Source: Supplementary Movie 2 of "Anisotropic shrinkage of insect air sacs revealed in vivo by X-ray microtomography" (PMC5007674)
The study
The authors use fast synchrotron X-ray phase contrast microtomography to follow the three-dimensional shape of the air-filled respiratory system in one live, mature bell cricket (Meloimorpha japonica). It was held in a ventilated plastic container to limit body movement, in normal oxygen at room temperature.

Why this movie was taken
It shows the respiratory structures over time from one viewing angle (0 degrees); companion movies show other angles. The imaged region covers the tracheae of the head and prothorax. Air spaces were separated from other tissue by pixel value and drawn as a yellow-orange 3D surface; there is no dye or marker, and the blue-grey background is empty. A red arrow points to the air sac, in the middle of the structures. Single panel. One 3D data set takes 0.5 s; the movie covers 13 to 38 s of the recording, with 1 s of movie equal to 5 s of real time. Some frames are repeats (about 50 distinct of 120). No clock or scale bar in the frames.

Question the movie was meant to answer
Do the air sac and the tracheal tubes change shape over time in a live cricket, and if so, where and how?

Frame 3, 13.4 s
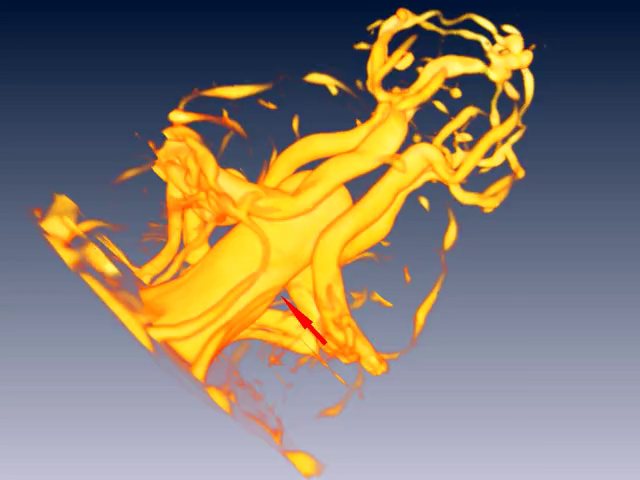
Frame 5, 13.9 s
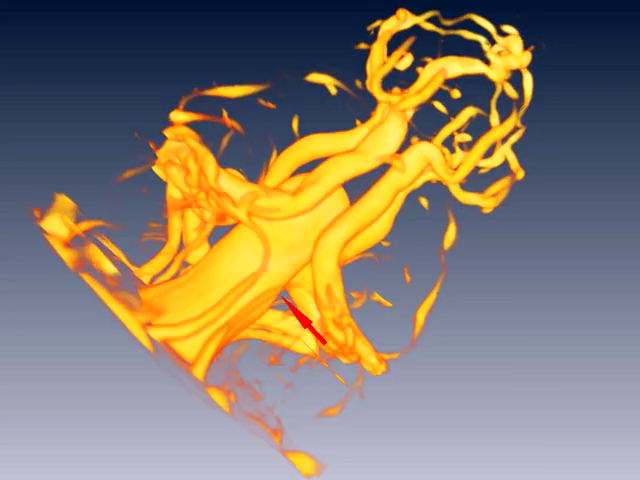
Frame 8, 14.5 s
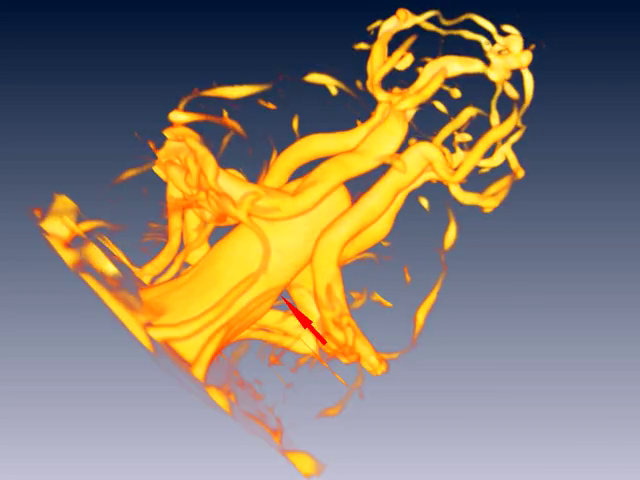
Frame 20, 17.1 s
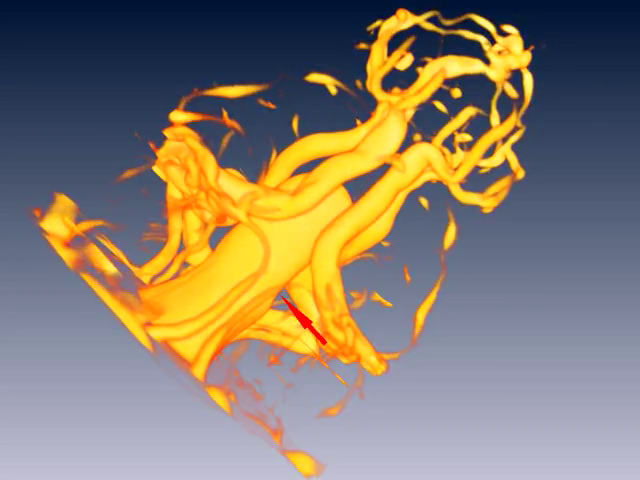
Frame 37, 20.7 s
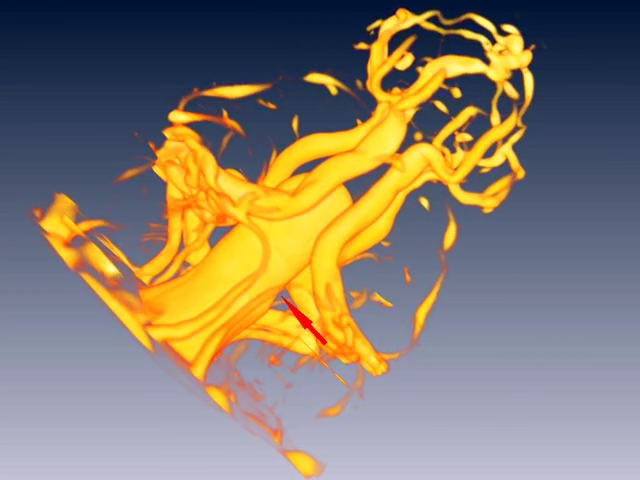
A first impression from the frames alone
A head air space is pulled toward the body at each front stroke and lags behind the sac. Seen: it shifts toward the body around 13.4–14.5, 25.2–25.8 and 36.5–37.1 s while the adjacent trunk and most head branches stay still. In the first stroke it is still displaced when the sac front has largely refilled, and in the third it is farthest displaced at about 36.9 s, after the front's deepest retreat. Inference: the movement reaches from prothorax to head in a local strip of tissue, such as a muscle, oesophagus or dorsal vessel with an attached trachea. The lag could mean a forward-travelling pull or slow viscoelastic relaxation. The sac stroke may then be a side effect of another movement such as swallowing, and not a ventilatory act.

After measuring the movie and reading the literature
A head air pocket jerks backward with strokes
In one live cricket, a tiny air pocket in the back of the head shifted toward the body at all three sudden strokes of the large prothoracic air space in a 25-second movie, clearly in two and weakly in one, while the nearby air tubes hardly moved.

The paper says only the air sac moves clearly and the smaller tubes are nearly static. One small air space breaks that rule in this one recording. It is a round body at the back of the head, beside the bend of a tracheal trunk. With repeated frames removed there are 50 tomograms at 0.5 s. The body sits still to about 0.3 px and shifts toward the thorax in 3 of 3 strokes: 6.8 px at 14.5 s, about 1 px at 25.0-25.5 s and 4.4 px at 36.5 s. Two are strong and one is weak. The trunk beside it moves no more than 0.4 px, and other head features about 1 px, mostly drift. Three other viewing angles show it at the same times. They exclude a projection effect, but are not independent animals, and the amplitude in s4 is only about half that in the main view.

A lag is present in 2 of 3 strokes and sits at the sampling limit. The sac front is deepest at 14.0, 25.0 and 36.0 s; the head body peaks one tomogram later in strokes 1 and 3, and zero or one later in stroke 2. In those two strokes the front has rebounded beyond rest while the head body is still back, though the front was also forward before stroke 1. The amplitudes do not scale: the head moves least at 25 s, the only one of these strokes with a sharp area loss at slice 290. A rigid link explains this poorly, but three events cannot separate a travelling pull from slow recoil.

The cause is untested: no released movie shows unsegmented tissue from the sac to this body. A local strip of tissue is the natural inference. Soft tissue continues from the sac's blunt tip into the head, and the sac has a brighter rim that neighbouring trunks lack, so I put foregut first (0.4), then neck or mouthpart muscle. Against the foregut reading, the visible change of the sac wall at slice 290 occurs at only one of the three strokes, the one with the weakest head shift. Heart is unlikely, since grasshopper heart-region pulsation is near 0.8-1.0 Hz. Locust foregut does contract rhythmically and pump air at the moult.

The paper plots the strokes and trachea 1 dips with them, but not this shift. Searches found no such report. What is new is small: one head air space, one cricket, three events. Following the tissue in the raw volumes over all seven strokes would decide it.

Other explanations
1. Neck or mouthpart muscle twitch that tugs the air space and dents the sac. For: brief, local, variable amplitude; the paper says muscle action was not revealed. Against: head and trunks do not move. 0.27.
2. Dorsal vessel or accessory pulsatile organ. For: runs from thorax to head. Against: grasshopper heart-region pulsation is about 0.8-1.0 Hz, far faster than one event per 11 s, and would blur in 0.5 s scans. 0.05.
3. Pressure pulse in haemolymph displacing free tissue. For: trachea 1 dips at the same times in Fig. 2b. Against: the air space moves far more than its neighbours, is not proportional to front retreat, and in 2 of 3 strokes is still back when the front has rebounded. 0.18.
4. Artefact. The shift: 0.03, since repeats were removed, two trackers and four views agree and neighbours are still. The lag: about 0.3 that it is a sampling effect, because it is at most one 0.5 s scan, is ambiguous in one stroke, and motion inside a scan distorts the reconstruction.
Remainder: other tissue.

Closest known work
Nearest, opened: PMC5007674, the same recording. It reports the sac strokes and plots synchronous trachea 1 dips. Left as new: the head air space's shift and its timing.
Opened (passages): PMC3429060, locust foregut moves rhythmically under stomatogastric control, passes food from pharynx to crop and pumps air at the moult. Same candidate organ; differs in species, isolated preparation, no imaging of a head air space.
Opened (passages): PMC2672055, X-ray imaging of grasshopper heart, air sacs and tracheae, with compressions synchronous or not with the heartbeat; abdomen, no head-prothorax coupling.
Not opened, search result only: PMC3061581 (MR movies of air-sac and digestive motion in Manduca pupae), PMC5861067 (mosquito head pumps), PMC11418177 (hawkmoth ventilation).
Six searches of open papers found no report of a head air space moving with prothoracic sac strokes in a cricket; paywalled anatomy of cricket foregut was not reachable.

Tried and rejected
Head drift or whole-head nod: rejected; control features move no more than about 1 px bodyward (one 1.5 px) and do not follow the 6.8 and 4.4 px events.
Repeated frames: removed.
The template tracker failed in s5, giving a false forward -2.8 px at v3, and under-read in s4 (3.5 px); a blob detector was used for both, but s4 still reads lower than main.
One control box (L_515_105) hit search limits and was discarded.
Ring brightness around slice 290: 1-2 grey levels of noise, single-volume peaks near 3, 25, 47 and 61 s, none at 14 or 36 s; not used as evidence.
Proportional coupling of front retreat and head shift: not supported (n = 3).
A universal half-second lag: narrowed to 2 of 3 strokes.

